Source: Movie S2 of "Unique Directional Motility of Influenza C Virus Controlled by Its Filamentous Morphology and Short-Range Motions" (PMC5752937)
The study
The authors place purified influenza C virus on glass coated with bovine mucin, which carries the viral receptor, and track single particles. The virus has one spike protein, HEF, with a receptor-binding (HA) domain and an esterase (ES) domain that cleaves an acetyl group from the receptor. There are no cells.

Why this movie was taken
It tests the part played by the ES domain. An antibody against this domain (K16) is added during recording; a white circle in the upper left marks the timing of the addition. The strain is probably Ann Arbor/1/50, not named in the legend. Single panel, surface reflection interference contrast microscopy, unlabelled: virus particles in contact with the glass appear dark on grey, filamentous ones as rods and spherical ones as spots. Room temperature (25 to 27°C). Images were acquired every 1 s; the movie plays at 50× speed. No clock is visible in the frames supplied. Scale bar (black, lower right) 1 µm.

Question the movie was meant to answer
How do the virus particles behave on the surface before and after the anti-ES antibody is added?

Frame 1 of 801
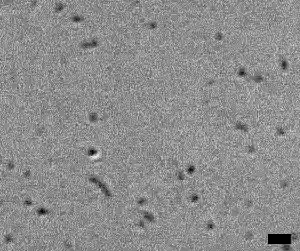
Influenza C particles are sitting on a lawn of bovine mucin, held by many weak bonds at once. Each virion is studded with HEF trimers, whose HA domain binds 9-O-acetylated sialic acid on the mucin, while the ES domain on the same spike removes that acetyl group and so destroys the receptor. In other work, single bonds of this kind are weak and short-lived, so a particle stays attached only because many spikes share the load. Binding and cleavage together should let contacts turn over, and a particle could then release, or perhaps shift toward uncleaved receptors beside it. With no cells present, any movement must come from this chemistry plus thermal agitation or flow.

Antibody K16 will test the ES domain's share: if cleavage drives turnover, blocking it should leave particles more firmly held.

The addition marker is absent, so HEF should still have both activities. About thirty particles lie close enough to the glass to give contrast, mostly as spots, with a few short rods and one gently curved filament just over 1 µm long. That filament is dark along its whole length, suggesting contact from end to end. Fainter spots are probably smaller or less closely attached. One frame cannot show whether any particle is moving.

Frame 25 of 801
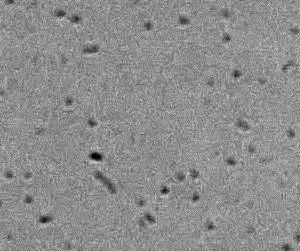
With both HEF activities still intact (no antibody marker yet), attached particles are creeping across the mucin without letting go. The curved filament has moved about 0.3 µm in roughly 24 s, broadside rather than along its length. Two short rods also shift sideways by a similar distance, in small cumulative steps. The rods and the filament head in different directions while many neighbouring spots barely move, which argues against flow or stage drift. Sideways travel would fit a rod rolling: bonds let go on the side where receptors have been cleaved, and fresh spikes bind on the other. Rolling itself cannot be seen here, and whether cleavage drives it remains for K16 to test.

Particles are also still binding: about six new spots appear, probably virions arriving from solution. One spot beside a rod fades, perhaps lifting slightly off the glass, while the darkest particle loses its bright fringe early on, probably as its contact settles.

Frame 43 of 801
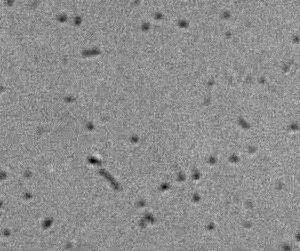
With the K16 marker still absent, HEF's working contacts keep turning over, and now a particle turns as well as travels. The darker short rod near the lower-left edge pivots steadily by roughly 40° while it travels about 0.2 µm. This suggests bonds are being exchanged unevenly along its length, so one end advances faster than the other. The long filament keeps moving mostly broadside, about 0.2 µm in 18 s, and its bent end straightens along the way, as if a lagging section had caught up. The rod near the top also continues sideways. Spots creep too, including two near the right edge that move toward each other, again unlike flow or drift.

The darkest particle shifts, and from about frame 37 a bright fringe appears on one side as its dark contact area narrows. It is probably tilting, with one flank farther from the glass, so its contact had not settled for good, as I suggested earlier. Three clear new spots show that virions are still landing. Thermal motion under weak binding could explain the motion without cleavage.

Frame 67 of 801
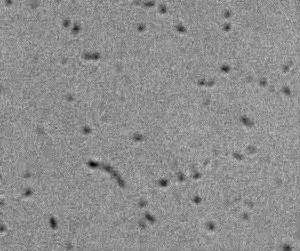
HEF's contacts are still turning over, with no K16 marker yet, and the filament now shows that they need not do so evenly along a virion. By about frame 51 the gap between the filament and the darkest particle has closed. The filament's middle and far end then keep moving broadside by about 0.2 µm while the end beside that particle lags, so the filament bows. The particle is probably anchoring or obstructing that end, though contact alone does not prove they are bound. The particle's bright fringe shrinks over the same period, suggesting that it tilts back toward the glass.

The short rod near the lower-left edge turns a further 65° or so and shifts about 0.2 µm, so its uneven bond exchange persists.

Other spots darken or newly appear near the right side from about frame 51. One of them creeps roughly 0.3 µm while darkening, so gaining closer contact does not stop movement. Nothing here yet separates cleavage from weak binding.

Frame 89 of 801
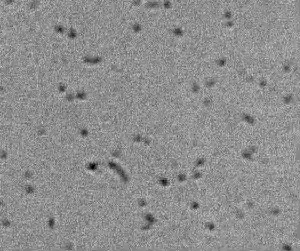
HEF's contacts are still breaking and reforming, with no K16 marker yet, and the filament now pulls clear of the particle that held or blocked its end. A gap opens by about frame 78 and widens, and the bow straightens a little. The middle and far end meanwhile advance broadside by another 0.25 µm or so at their earlier steady pace, so the held end catches up while the rest never pauses. The hold was therefore reversible, although the filament's dark length also shortens a little, so part of that end may have lifted off the glass.

Contact is brief for some virions. One spot below the upper rod darkens by frame 71 and fades almost completely by frame 89, consistent with a particle that gained too few bonds to stay. In the upper-left pair, one spot disappears for about ten frames before a spot returns nearby, either the same virion re-binding or a new one. Several other virions land and persist.

Neighbouring spots separate in one pair and converge in another, which still argues against drift. The short lower-left rod now barely travels, so movement is not uniform among virions. Cleavage remains untested.

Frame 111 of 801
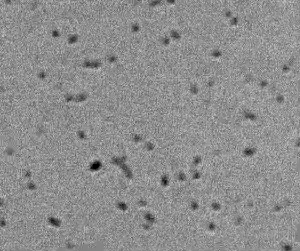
HEF still lets virions gain, lose and rearrange contacts, with no K16 marker yet, and the short lower-left rod shows how far a contact can fail and recover. Its dark contact shrinks by frame 93 and stays weak, with a bright flank, to frame 100. By frame 104 it is dark again but turned well away from its old axis. The virion probably tilted up on a few remaining bonds and re-bound along a new line, though replacement by another virion is possible.

The filament creeps another 0.2 µm broadside, and its upper end runs into a fainter particle, making a fork by frame 111. The two overlap, but that does not show they are bound. The darkest particle darkens and broadens by frame 93 and stays so, probably settling more closely.

About five spots appear. One left-side spot fades and is gone by frame 111, when another appears nearby, so a hop or an unrelated landing are both possible. Cleavage remains untested.

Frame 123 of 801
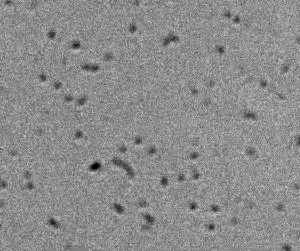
HEF's bonds are still turning over, with no K16 marker yet, and virions that meet can also part again. The fork at the filament's upper end opens: the fainter particle draws away through frame 119 and is a separate spot by frame 121, while the filament itself shifts by 0.1 µm at most. Their overlap was therefore a passing encounter, or at most a weak association. In the upper middle, two virions instead close their gap by about frame 117 and now form one arched contact. Whether they adhere or merely touch is unclear.

The right-hand virion of the upper-left pair almost loses contact at frame 115, then darkens again about 0.2 µm from its earlier place by frame 123. It probably hung on by a few bonds before new spikes engaged, as I inferred for the lower-left rod, though replacement is possible.

A virion that lands near the left side by frame 113 stays. Near the right edge, two contacts weaken only in the last frame, too recently to call release. Cleavage remains untested.

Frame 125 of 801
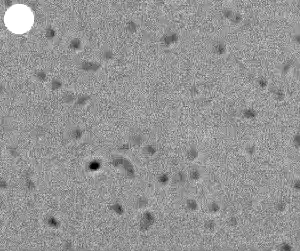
K16 has just been added: its marker appears at frame 124, so this is the start of the test of the ES domain. Within a second or two, little antibody has probably mixed down to the glass and bound HEF, and most spikes may still bind and cleave.

The well-defined virions, including the filament and the joined upper-middle pair, all stay attached, so addition does not strip them off. Most shift slightly in the same direction, unlike their earlier independent creeping; pipetting probably nudged the sample. The two contacts that weakened near the right edge are still present, so neither virion had released. Several faint spots are lost, but the whole image softens at this moment, so I would not call that detachment.

If K16 blocks cleavage but leaves the HA domain free, virions should stay bound and slow down. If it also hinders HA binding, they should come off instead.

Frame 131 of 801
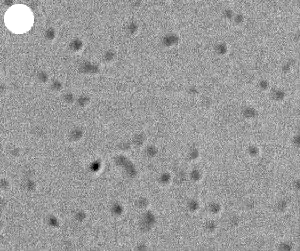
HEF's HA domain is still holding the virions about 7 s after K16 went in: the filament, the joined upper-middle pair and nearly all the clear spots remain on the mucin. K16 therefore causes no immediate mass release, but the antibody may still be mixing and binding, so this is not yet evidence that cleavage is blocked.

Virions also continue to make new contacts. One spot appears between the lower-left rod and its neighbour by frame 128 and persists, and another appears near the lower edge, so at least some virions evidently still have free HA sites.

Movement has not stopped either. The filament advances by about 0.05 µm and the upper-left rod keeps creeping sideways, both close to their pace before K16, while the shift shared by all particles is only about 0.01 to 0.02 µm. Bonds are therefore still being exchanged, though blur makes these small distances uncertain. The darkest particle's contact narrows and its fringe brightens, but several neighbours gain fringes on the same side, so a focus change is more likely than tilting. One faint right-edge contact is nearly lost, possibly a weakly held virion leaving.

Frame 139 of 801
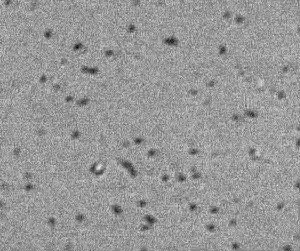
About 15 s after K16 went in, HEF still holds the filament and most clear virions on the mucin, but movement has not stopped. The upper-left rod creeps about 0.08 µm sideways in 8 s, as fast as before K16. The filament shifts by no more than about 0.05 µm, roughly half its earlier pace at most. Until now it had advanced without a clear pause, easing off only just before the marker, so this may be the start of slowing, but 8 s is too short to say.

Binding sites remain available: new contacts appear near the upper right by frame 135 and beside the right-hand rod by 136, and both persist. One virion near the right edge loses its dark contact between frames 132 and 135, consistent with lifting or release, and the lower-left rod's contact weakens late, so K16 has not locked every contact.

Several faint contacts become distinct as focus recovers, including one near the right edge, so the loss I suggested there was probably blur. The darkest particle changes to a bright centre with a dark crescent; it may be tilting or lifting, but refocusing at the same time makes that uncertain.

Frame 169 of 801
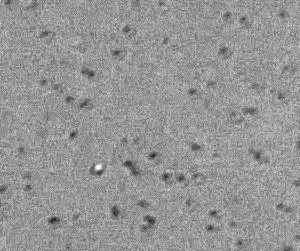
About 45 s after K16 went in, HEF contacts are still being lost and remade, but travel is slowing across the surface. The filament covers only 0.05 to 0.08 µm broadside in 30 s, against about 0.2 µm in 20 s for most of the period before K16. The upper-left rod creeps about 0.12 µm, roughly half its former pace, turning slightly as its dark length shortens, and fewer spots shift noticeably than before. This is the direction expected if lost cleavage leaves more spikes engaged.

The antibody has not locked the virions down. The right-hand virion of the upper-left pair loses its dark contact by frame 144 and does not regain it. The joined upper-middle pair holds until frame 159, breaks into two faint spots by 164, and leaves one weak spot at 169. These are probably release or lifting, beyond the modest focus variation, because neighbours stay dark. A virion above the upper-left rod still moves about 0.3 µm in small steps. A new virion lands near the upper right by frame 159 and stays, so HA binding persists.

The darkest particle keeps its bright centre from frame 149, which favours real lifting or tilting over refocusing. The remaining turnover could reflect incompletely blocked cleavage, weakened HA contacts, or weak binding alone.

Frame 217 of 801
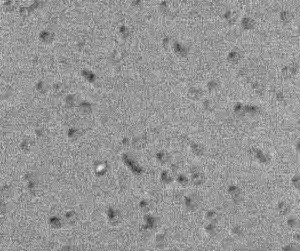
HEF contacts are still turning over 45 to 93 s after K16, but the filament has almost stopped travelling. Its dark length recovers by frame 177, suggesting that a lifted section re-bound, and it then shifts by only about 0.05 to 0.08 µm in 40 s; before K16 it covered about 0.2 µm in 20 s with no clear pause. Most spots are also nearly fixed: about one contact in seven outside the filament travels more than 0.2 µm over these 48 s, against nearly half before K16. This fits lost cleavage leaving many spikes engaged on virions of either shape.

A few spot-like virions are not arrested: one right of the filament creeps about 0.3 µm and one in the upper right about 0.4 µm, both in small steps. With fewer bonds, they may need little or no cleavage to move, or their HEF may be incompletely blocked.

New virions still land and stay, including one in the upper middle by frame 185, so HA binding persists. The virion above the upper-left rod loses contact after frame 201. The darkest particle brightens further, then dims from frame 193, so its lifting was probably partly reversible; ring-like neighbours suggest some defocus.

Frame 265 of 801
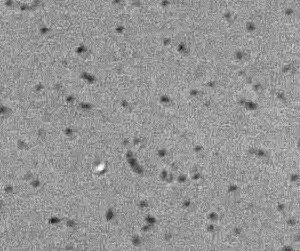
HEF now holds virions with gains outpacing losses: between about 93 and 141 s after K16, at least four contacts form or strengthen, and none of the well-defined virions clearly leaves. One in the upper middle binds by frame 225 and stays almost fixed; another reaches the left edge by 241. A faint contact above the upper-left rod darkens only by 265, perhaps the virion that lost contact earlier, re-binding. This fits HA binding without efficient receptor destruction, though better focus also sharpens existing spots.

Movement is reduced but not abolished. The upper-right virion still creeps about 0.2–0.3 µm, then its contact weakens, while its neighbours stay put. The filament's upper end shifts 0.1–0.2 µm, mostly before frame 249, while its lower end stays nearly put, so some spikes still exchange bonds but the virion barely travels. The right-hand rod similarly turns with little displacement. Residual cleavage or spontaneous unbinding could explain both.

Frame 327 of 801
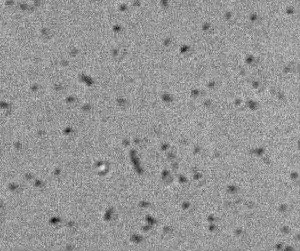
HEF contacts are still exchanging 141 to 203 s after K16, so the antibody has not locked every virion down. Several spots creep steadily in different directions: two upper-right neighbours each travel about 0.4 µm, one toward the upper edge and the other away from it, which rules out shared drift. The second darkens as it goes, so its contact tightens without stopping it. By contrast, the filament's lower end barely moves while its upper end swings 0.1–0.2 µm, as if many spikes hold one end while others re-engage.

Gains still modestly outpace losses. A virion lands near the top by frame 306, so HA still binds. Losses continue too: the dark virion above the upper-left rod loses contact between frames 296 and 306, with only a faint spot nearby by 327, and a joined pair on the right opens a gap. K16 probably leaves some spikes unblocked, or spontaneous unbinding suffices for virions with few bonds.

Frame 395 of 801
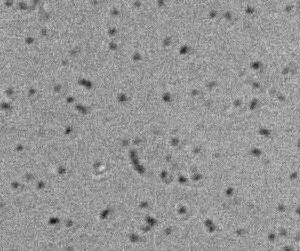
HEF is capturing virions only slightly faster than they leave 203 to 271 s after K16, while the filament stays within about 0.05–0.1 µm of its place. At least four contacts appear and persist, near the left edge, in the upper left, in the upper middle and on the right. HA therefore still binds. In the upper left, a brief bright spot at frame 350 is replaced by a dark one by 361, probably a virion hovering just off the glass before engaging.

Some small virions are not arrested. The upper-middle newcomer creeps about 0.4–0.5 µm. In the upper right, one virion's contact fades at about frame 349 and is dark again nearby within a few seconds, probably a hop by the same virion; after frame 372 it travels about 0.4 µm in 23 s, faster than the filament moved before K16. Most spots nevertheless hold still. The darkest particle has lost most of its contact.

The long-standing filament arrest fits blocked cleavage on a many-bond virion, whereas the minority of spots that still move probably do so through residual cleavage or spontaneous unbinding of few bonds.

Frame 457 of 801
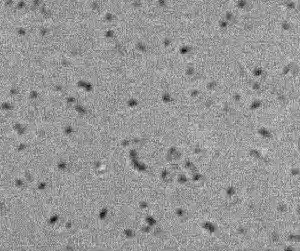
HEF keeps exchanging contacts 271 to 333 s after K16, and the filament shows that no single part of it is permanently pinned. Its upper end now stays put while its lower end swings about 0.1–0.15 µm, sharpening its bend. This reverses the earlier pattern, so the anchoring bonds probably shift along the virion even though it barely travels as a whole.

A few small virions still roam. The upper-middle newcomer creeps another 0.3–0.4 µm past a stationary neighbour. An upper-right virion meets its neighbour by frame 416, then moves around to its other side, covering about 0.5 µm overall.

New contacts in the upper middle, right of the filament and near the upper-right corner persist, so HA still binds. A short rod on the right loses most of its contact by frame 416 without recovery, while one virion right of the filament loses and regains contact. Residual cleavage or spontaneous unbinding must therefore still permit turnover. The roaming virions are a minority, though somewhat more numerous than in neighbouring intervals: most spots hold nearly still, so the slowing since K16 is shared by small virions and the filament.

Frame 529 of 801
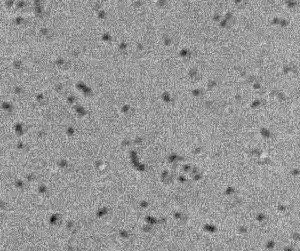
HEF's receptor binding still works 333 to 405 s after K16, and captures slightly exceed losses. About six virions arrive by frame 493 and stay: near the left edge, in the upper middle, beside two upper-right neighbours and toward the lower right. They have probably spent minutes in antibody solution, so K16 evidently does not abolish HA binding.

The filament stays within about 0.05 µm for these 72 s. Two short rods near the lower edge turn by roughly 20–40° with little travel, so bonds still exchange unevenly beneath them.

Some spots remain mobile. The upper-middle virion creeps another 0.4 µm past its stationary neighbour, and an upper-left one moves about 0.5 µm toward the upper edge, both gradually. Residual cleavage or spontaneous unbinding of few bonds could explain this.

Release can also still occur: a dark right-side virion turns bright and ring-like by frame 505 and is gone by 529, suggesting that it lifted before leaving.

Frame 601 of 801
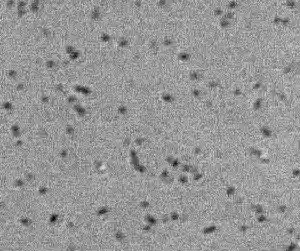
HEF is still binding receptors 405 to 477 s after K16, and captures again slightly exceed losses. About five virions dock and persist, including ones near the lower-left corner by frame 565, toward the lower right by 577 and beside the upper-right cluster by about 589. In the upper left, a bright spot next to an attached virion at frame 565 gives way to a dark one by 577, probably another virion hovering before its spikes engage.

The filament again stays within about 0.05 µm. The upper-left rod turns by roughly 20° and a short contact at the right by more, with little travel, so some bonds still exchange.

On the left, several spots creep about 0.4–0.5 µm gradually, two toward the upper edge and one away from it, which argues against drift. Attachment can still fail: a right-side virion darkens by frame 565 and is nearly gone by 601. Residual cleavage or spontaneous unbinding of few bonds remains possible. These movers stand out because most spots, like the filament, are now nearly fixed.

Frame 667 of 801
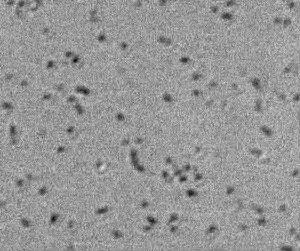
HEF is still capturing virions 477 to 543 s after K16. Below the cluster to the right of the filament, a dark contact with a bright flank at frame 645 becomes one solid dark contact by 656. The virion probably first touched down tilted, then drew more spikes onto the mucin. A similar brightening precedes a broader contact in the right-centre by 623, and another virion docks near the right edge by 623. HA therefore remains available.

The filament again stays within about 0.05 µm, while one virion in the adjacent cluster travels roughly 0.4 µm into the gap between its neighbours, pausing partway. Another above and to the left of the filament creeps about 0.3 µm. These are exceptions: most spots are as still as the filament, so small size does not by itself keep a virion moving, and the few that roam probably have unusually few working bonds.

Contacts also weaken: one left-side spot fades by about 623, and the lower-right rod shortens late, perhaps as one end lifts. Residual cleavage or spontaneous unbinding could explain both.

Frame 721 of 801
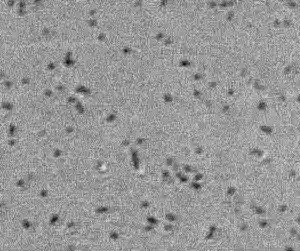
HEF bonds at one end of the filament let go late in this interval, 543 to 597 s after K16. The filament's lower end stays dark through frame 703, then is bright by 712 and remains so, while the rest hardly moves. That end has probably lifted off the glass, leaving the upper part as the anchor; neighbours stay dark, which argues against defocus. The arrest is therefore not a permanent lock: even a many-bond virion can peel locally, through residual cleavage or spontaneous unbinding.

Elsewhere bonds re-form. The lower-right rod lengthens again by frame 694 along a steeper axis, supporting my guess that one end had lifted. In the upper left, one of two adjacent virions brightens at 703, and a joined dark contact stands beside its old place by 721, probably re-binding.

Small virions still roam: one creeps about 0.3 µm up to the cluster right of the filament, and the one above and left of the filament travels a similar distance. HA binding persists alongside this turnover.

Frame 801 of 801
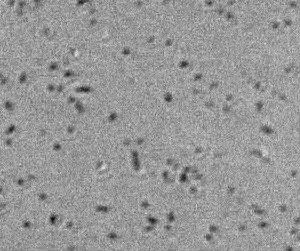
HEF continues to bind and release receptors up to 677 s after K16, with no clear excess of captures now. The joined upper-left contact separates by frame 734: one virion creeps roughly 0.4–0.5 µm toward the nearby rod, while its partner stays put, then turns bright in the last frame, probably lifting. That rod loses its bright flank and darkens along more of its length, suggesting that more spikes engaged. In the upper middle, one contact vanishes by 748; another appears nearby by 774, either re-binding or a new arrival.

I read the lower-right contact as one rod, but it separates into two spots by 761, so it was probably two adjacent virions.

The filament moves less than about 0.05 µm, although its lower end has not clearly re-bound. Most small virions are now nearly fixed too, with only a few still creeping. The prolonged arrest of both kinds is consistent with cleavage driving travel while HA keeps virions anchored. The remaining creeping means motion is not abolished; residual cleavage and spontaneous unbinding remain unresolved.

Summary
Influenza C virions bind mucin through many HEF spikes. The HA domain grips 9-O-acetylated sialic acid and the ES domain destroys it, so contacts can turn over without total release. Before K16 (0 to 123 s), rods crept in different directions, pivoted, met and parted, while some spots hardly moved. The roughly 1.2 µm filament moved broadside at a nearly steady 0.2 µm per 20 s, slowing only in the last seconds, and covered about 1.3 µm in all.

K16 (marker at frame 124) caused no mass release. Travel continued for the first 15 s or so, then slowed over the next 30 s, while some contacts, including the joined upper-middle pair, were lost. From about frame 177 the filament mainly bent, swung and partly peeled, ending within about 0.4 µm of its frame 169 place after 632 s. Virions kept docking, so HA still worked, and contacts roughly doubled over the movie, a rise that began before K16 and levelled off late.

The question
Before K16, virions stay bound but many travel; afterwards they stay bound and most nearly stop. This is general, not confined to the filament. Outside it, about 40–50% of clear contacts moved more than 0.2 µm in 48 s before K16, about 15% did so 45 to 93 s after, and 2–17% later. The upper-left rod moved about 0.9 µm in 110 s, then 0.6 µm in the 288 s after frame 169, then under 0.2 µm. The lower-left rod adds nothing, having almost stopped by frame 67. In the companion anti-HA movie, virions travelled without slowing for 170 s until antibody was added, and then more than half came off. So slowing with time alone is unlikely, and adding antibody does not always leave virions attached.

This fits ES cleavage powering travel, as neuraminidase does for influenza A [PMC5366856, PMC6107293]. The answer is clear for slowing but partial for cause: there is no irrelevant antibody or mock addition. K16's epitope lies near the esterase active site and K16 inhibits hemagglutination little, but other work did not show that it blocks receptor destruction better than antibodies near the binding site [PMC6116000].

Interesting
Elongated virions travel mainly broadside. Rolling toward uncleaved receptors could explain this. I am confident of the direction but not of rolling; a label on one side of the virion would test it.

Small virions respond unevenly: some were nearly fixed before K16, and a minority still crept 0.3 to 0.5 µm per minute long after it. They may have few bonds, incompletely blocked HEF, or uneven mucin beneath them. I am confident of the heterogeneity. Antibody titration, a chemical esterase inhibitor and measured virion sizes would separate these.

Virions accumulate in clusters after K16, notably right of the filament by frame 801. Bivalent K16 could crosslink neighbouring virions, or spikes on one virion, which might add to the arrest, but dense mucin patches or chance would look similar. I am unsure. Repeating the addition with K16 Fab fragments, and mapping the mucin, would distinguish them.

